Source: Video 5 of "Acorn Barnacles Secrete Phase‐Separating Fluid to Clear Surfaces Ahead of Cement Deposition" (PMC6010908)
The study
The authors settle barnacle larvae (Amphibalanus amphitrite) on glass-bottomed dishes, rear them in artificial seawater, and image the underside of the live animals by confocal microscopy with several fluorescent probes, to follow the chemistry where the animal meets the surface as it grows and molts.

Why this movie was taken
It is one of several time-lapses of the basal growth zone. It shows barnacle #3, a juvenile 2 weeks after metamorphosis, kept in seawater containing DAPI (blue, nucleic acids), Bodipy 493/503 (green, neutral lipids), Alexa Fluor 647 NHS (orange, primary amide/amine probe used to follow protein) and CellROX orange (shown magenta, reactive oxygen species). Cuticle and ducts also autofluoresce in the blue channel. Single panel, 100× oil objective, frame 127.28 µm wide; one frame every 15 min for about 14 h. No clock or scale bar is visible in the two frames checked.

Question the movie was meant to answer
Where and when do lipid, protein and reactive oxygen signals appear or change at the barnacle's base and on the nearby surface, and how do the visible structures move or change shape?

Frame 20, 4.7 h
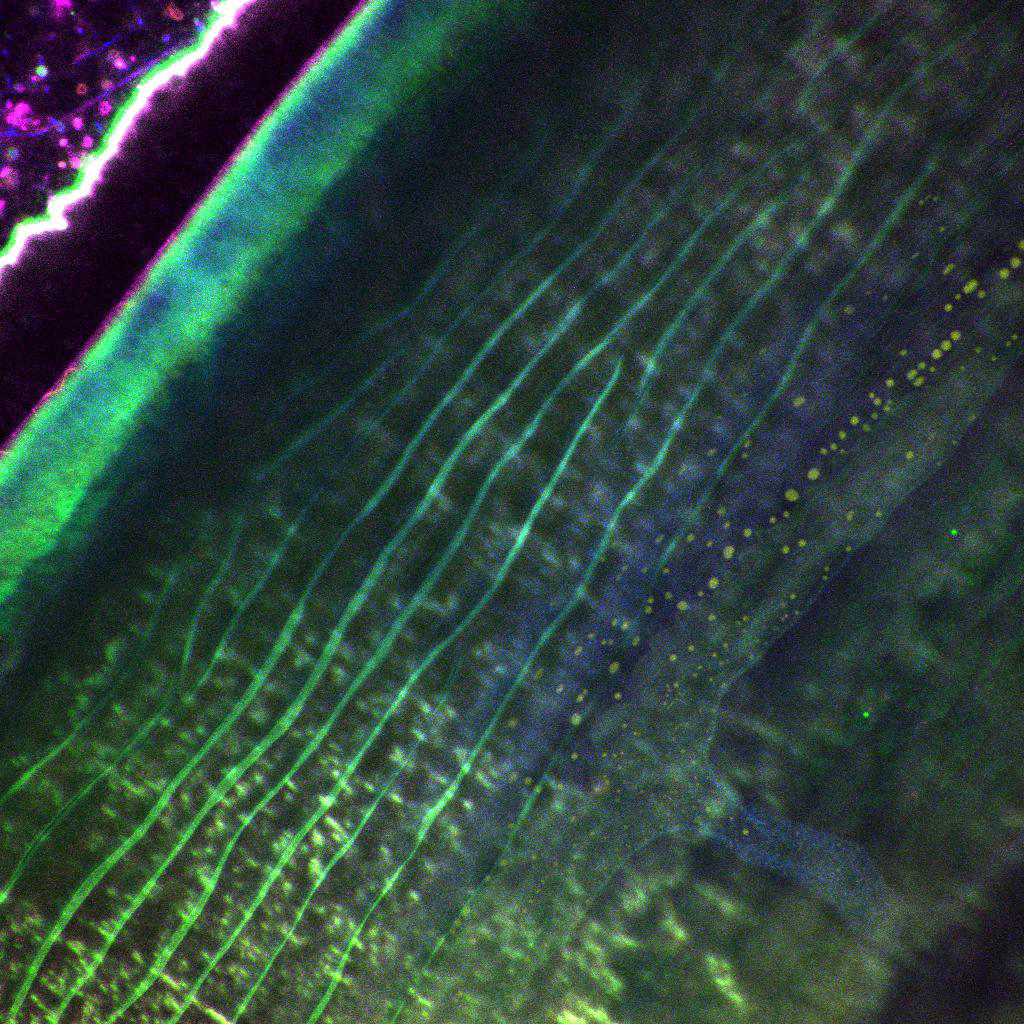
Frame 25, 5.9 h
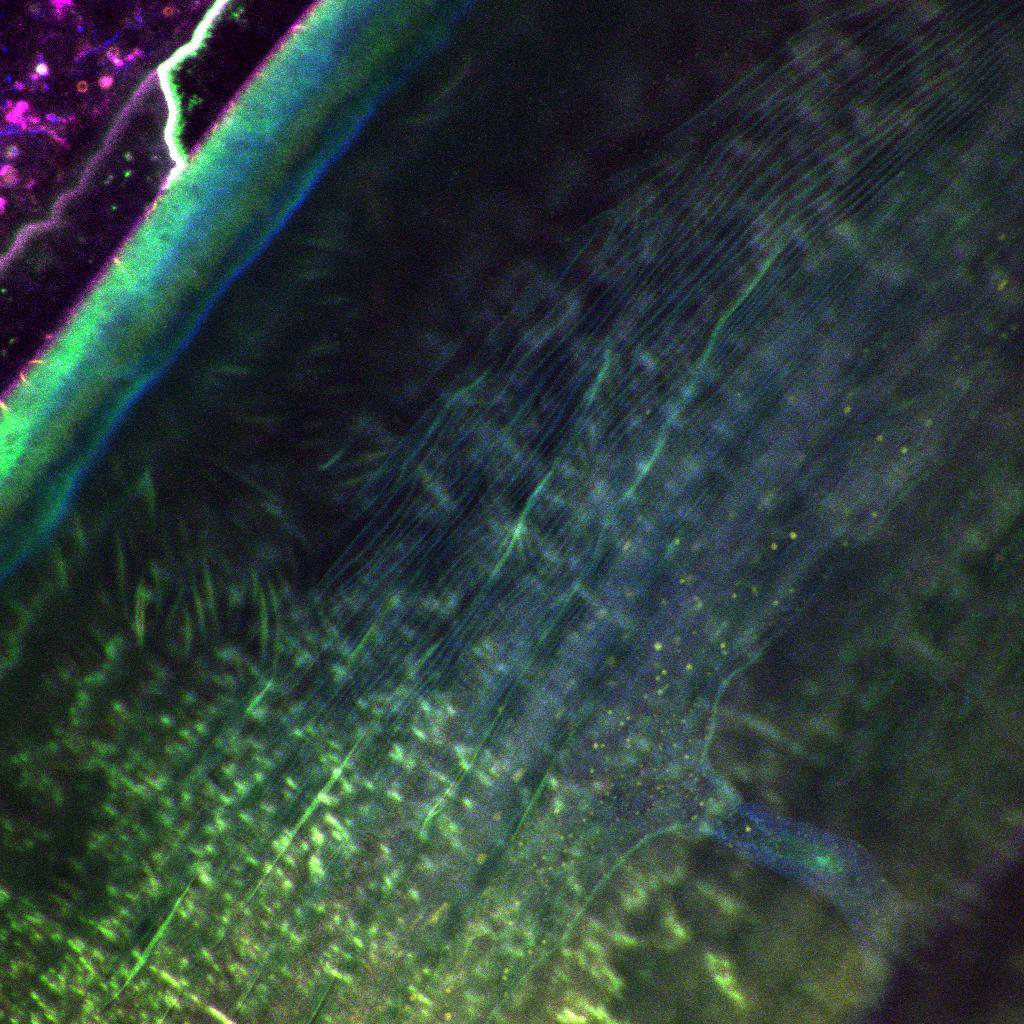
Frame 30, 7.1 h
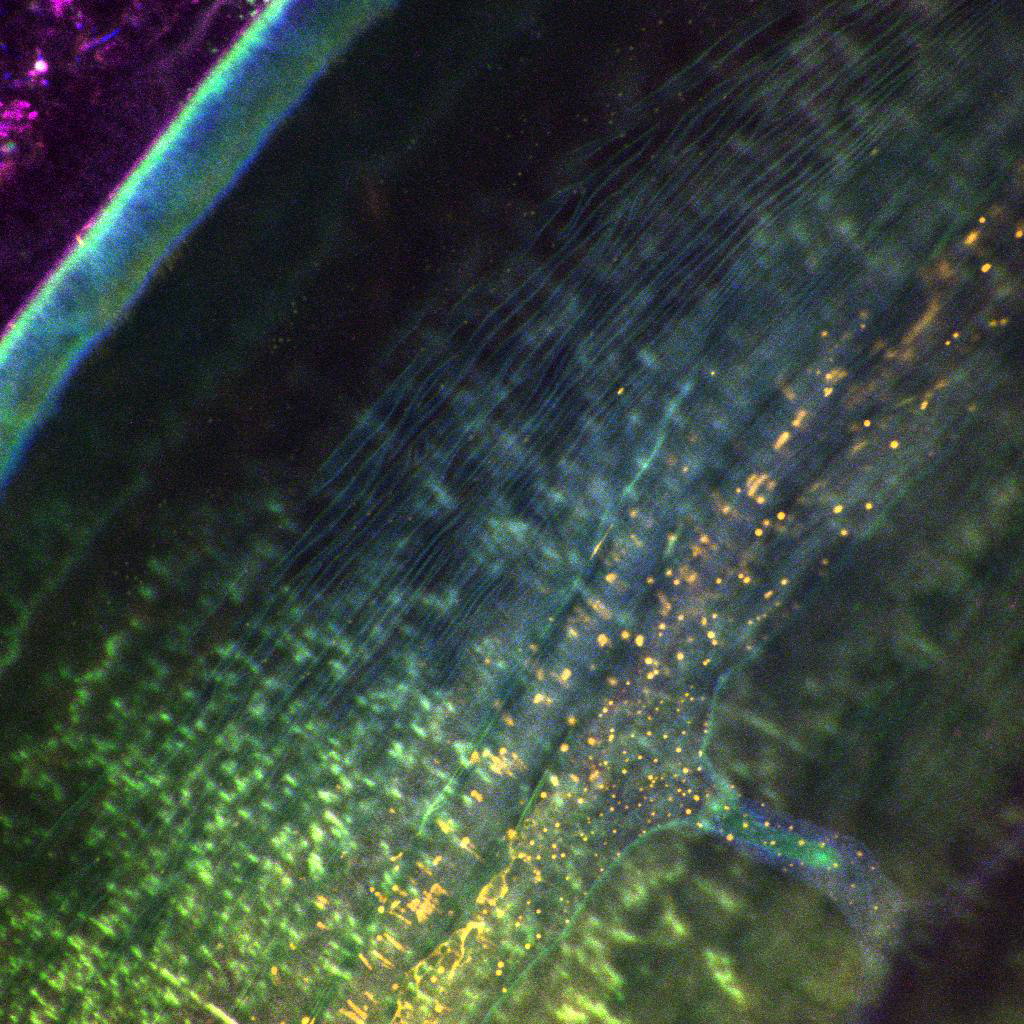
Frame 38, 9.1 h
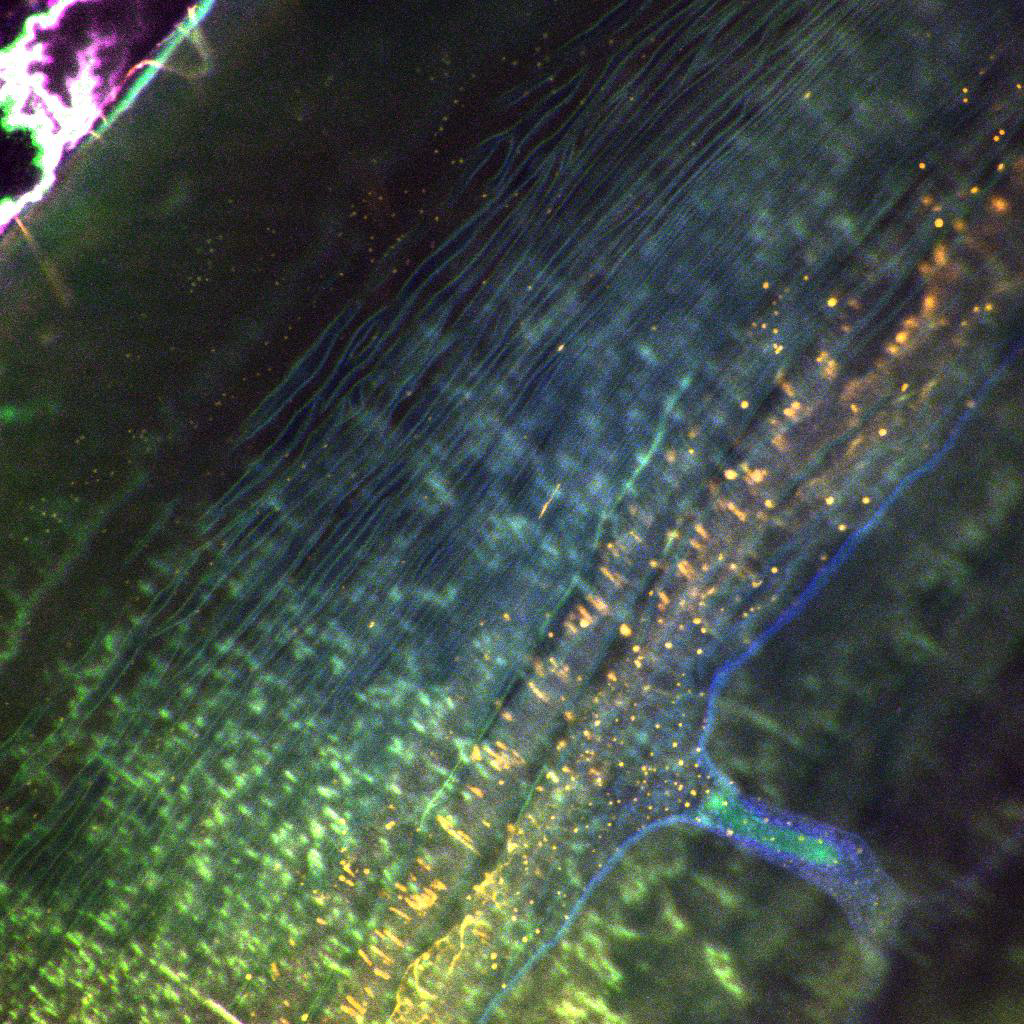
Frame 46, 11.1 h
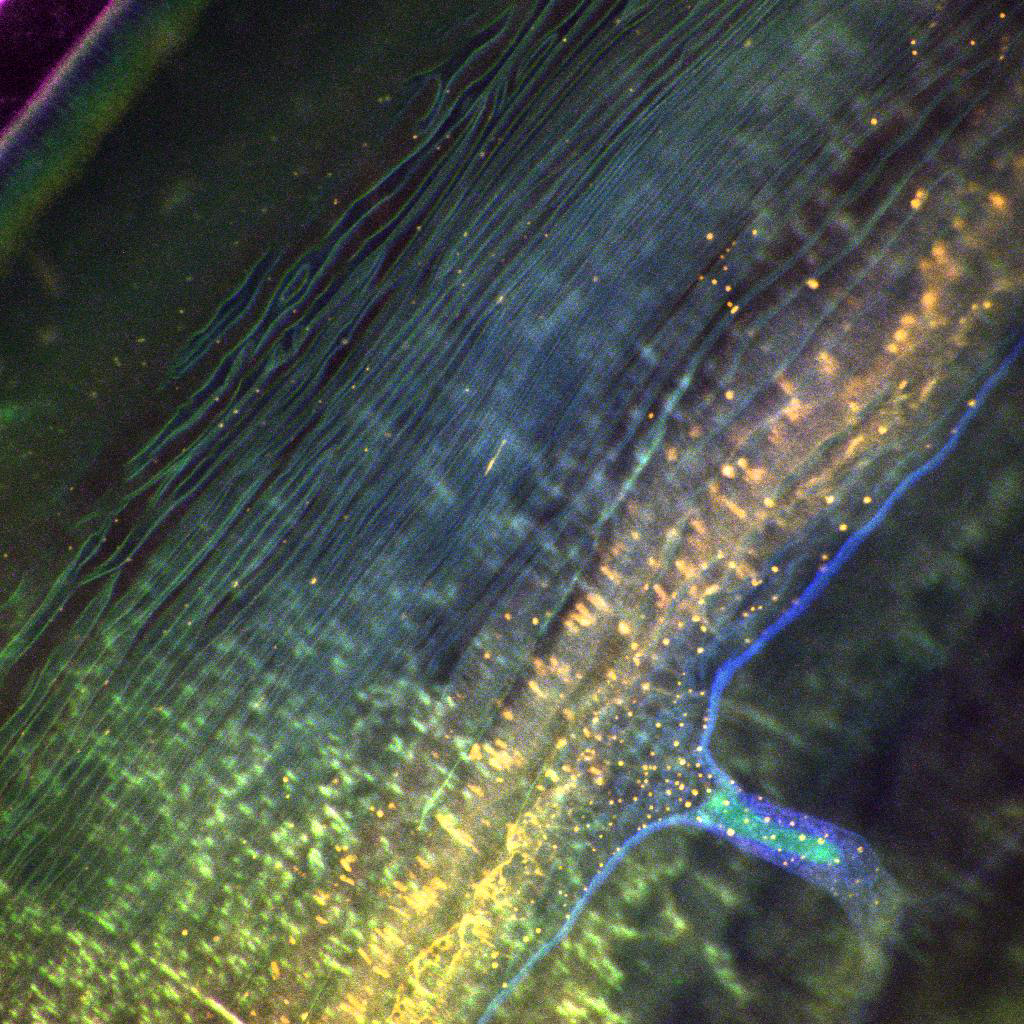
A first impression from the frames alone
Inner cuticle edge overtakes the old rim and the lipid band collapses as a lipid- and ROS-rich mass appears outside. Frames: the inner DAPI-channel line moves faster than the margin from 7.1 h, and the band thins to almost nothing by 8.6-9.1 h. Multichannel-bright material then appears against the margin, and by 9.6 h a fresh rim shows the CellROX line, DAPI-channel zone and lipid band seen at 0 h. Inference: the band may be a compartment between old and new cuticle edges, emptied when the new edge meets or ruptures the old one. That would make rim replacement itself the pump that delivers the surface-treating fluid. Expulsion is not directly seen.

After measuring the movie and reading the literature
Lipid-soaked rim strip slides out before fluid burst
In one event at the edge of one growing barnacle, a lipid-filled strip slid outward nearly as a rigid sheet and disappeared at the rim, and fluid appeared outside just before the strip's rear edge arrived; this looks more like a conveyor than a squeezed bag, but the cause of the burst was not tested.

Two limits come first. There is no depth information, so where the strip goes cannot be shown, and nothing here tests what triggers the fluid. The complete sequence was seen once.

The sequence itself is real. A blue-channel line forms at the inner edge of the lipid band at about 5 h and travels outward about twice as fast as the margin: 7.2-7.8 against 3.5-4.0 um/h in 3 of 3 transects. The band narrows from about 15 to 6 um between frames 25 and 35, and by frames 38-39 the line is at the rim. Bright multichannel material appears outside at frame 36 and peaks at frame 37. The next rim is layered like that at 0 h. The first reader had this order right, but narrowing began over an hour earlier than stated.

The proposed pump fares less well. An evenly squeezed bag should slow toward its outer edge. Instead the outer, middle and inner thirds moved 15.2, 16.7 and 16.3 um while the line moved 17.3 and the margin 8.2. Green total fell 54-68% with no consistent rise in mean, although one transect rose 12-13%. The strip therefore behaves as a nearly rigid sheet that leaves the focal plane at the rim. Rolling upward is the likely inference, and it matches the source's words: cuticle pulls around the edge, lipid infuses it, and exposure to seawater separates the fluid. Fig 4c shows what looks like this field but ends before the line arrives.

Some measurements do not fit a simple conveyor. Tissue behind the line moved more slowly than the line, and was nearly still at frames 24-26, so either the new cuticle unfolds, it lies in another layer, or the line is a detached or torn edge. The outer third also lagged slightly. The burst was abrupt, with haze and curved strands at frames 37-39, so a tear remains possible. Part of the mass may have come from beyond the frame.

The link between rear edge and burst is weak as a rule. The mass began while the line was 3-4 um short of the rim. An earlier onset at frames 21-22 occurred with a wide band, so only 1 of 2 onsets here fits. Among four other movies, S4 is a partial repeat in the same animal, S7 agrees at one end and fails mid-field, and S1 and S2 show fluid without overtaking. What remains is a measurement of a known process and an open question about burst timing, best settled by fast z-stacks.

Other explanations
1. Squeezed compartment emptied when edges meet (first reader; about 10% as stated). For: burst at the end of narrowing; S4 and lower S7 look similar; small lag of the outer third. Against: even squeezing predicts 9.7, 12.8, 15.8 um for the thirds, observed 15.2, 16.7, 16.3 (only outer and middle discriminate); 54-68% of green is lost with almost no material visible outside; mass precedes line contact by 2-3 frames; a front and droplets appeared at frames 21-22 with a 14-21 um band.
2. Tear, lift or detachment of old cuticle, the line being its trailing or torn edge (about 30%, partly compatible with the conveyor). For: line faster than the tissue behind it; abrupt onset; haze and curved strands at frames 37-39; line speeds up to about 9-11 um/h over frames 35-37; the paper says molted cuticle becomes taut and rips. Against: no tear is resolved; strands may be surface debris.
3. Focus change or bleaching (about 5%). Against: coherent texture over 10 intervals, sharp line, no fall in mean. Frame 38 haze may include a focus change.
4. Inflow from the neighbouring rim for part of the mass (about 35%): it enters at the top frame edge. Not testable in this field.

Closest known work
PMC6010908 (opened, the source) is nearest: same fluid, infused cuticle and growth-driven carriage around the edge. Left as new: speeds of line, band texture and margin, and the timing of one burst relative to the line. PMC3364257 (opened, passages only): barnacle metamorphosis and cuticle shedding on video; no rim fluid in those passages. PMC4619306, PMC11293433, PMC6969031, PMC3460823 (abstract openings only, not opened): molt-stage cement genes, plate proteomics, cyprid adhesive with lipid vesicles, crab cuticle hardening. Burden et al. on cuticle slip, cited by the source, did not appear in my searches and was not read; it may already report rim kinematics.

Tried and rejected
Unconstrained edge detection failed beside the bright mass; constrained tracking stopped at frame 35. Fluid volume versus band volume was not attempted: clipped signal, no z. Whole-band tracking was replaced by thirds with a mirrored null. Linear extrapolation predicted closure at frames 40-41; it came at about 38-39. Texture tracking in other movies was not done. A one-sheet conveyor from ducts to rim was rejected by a check.

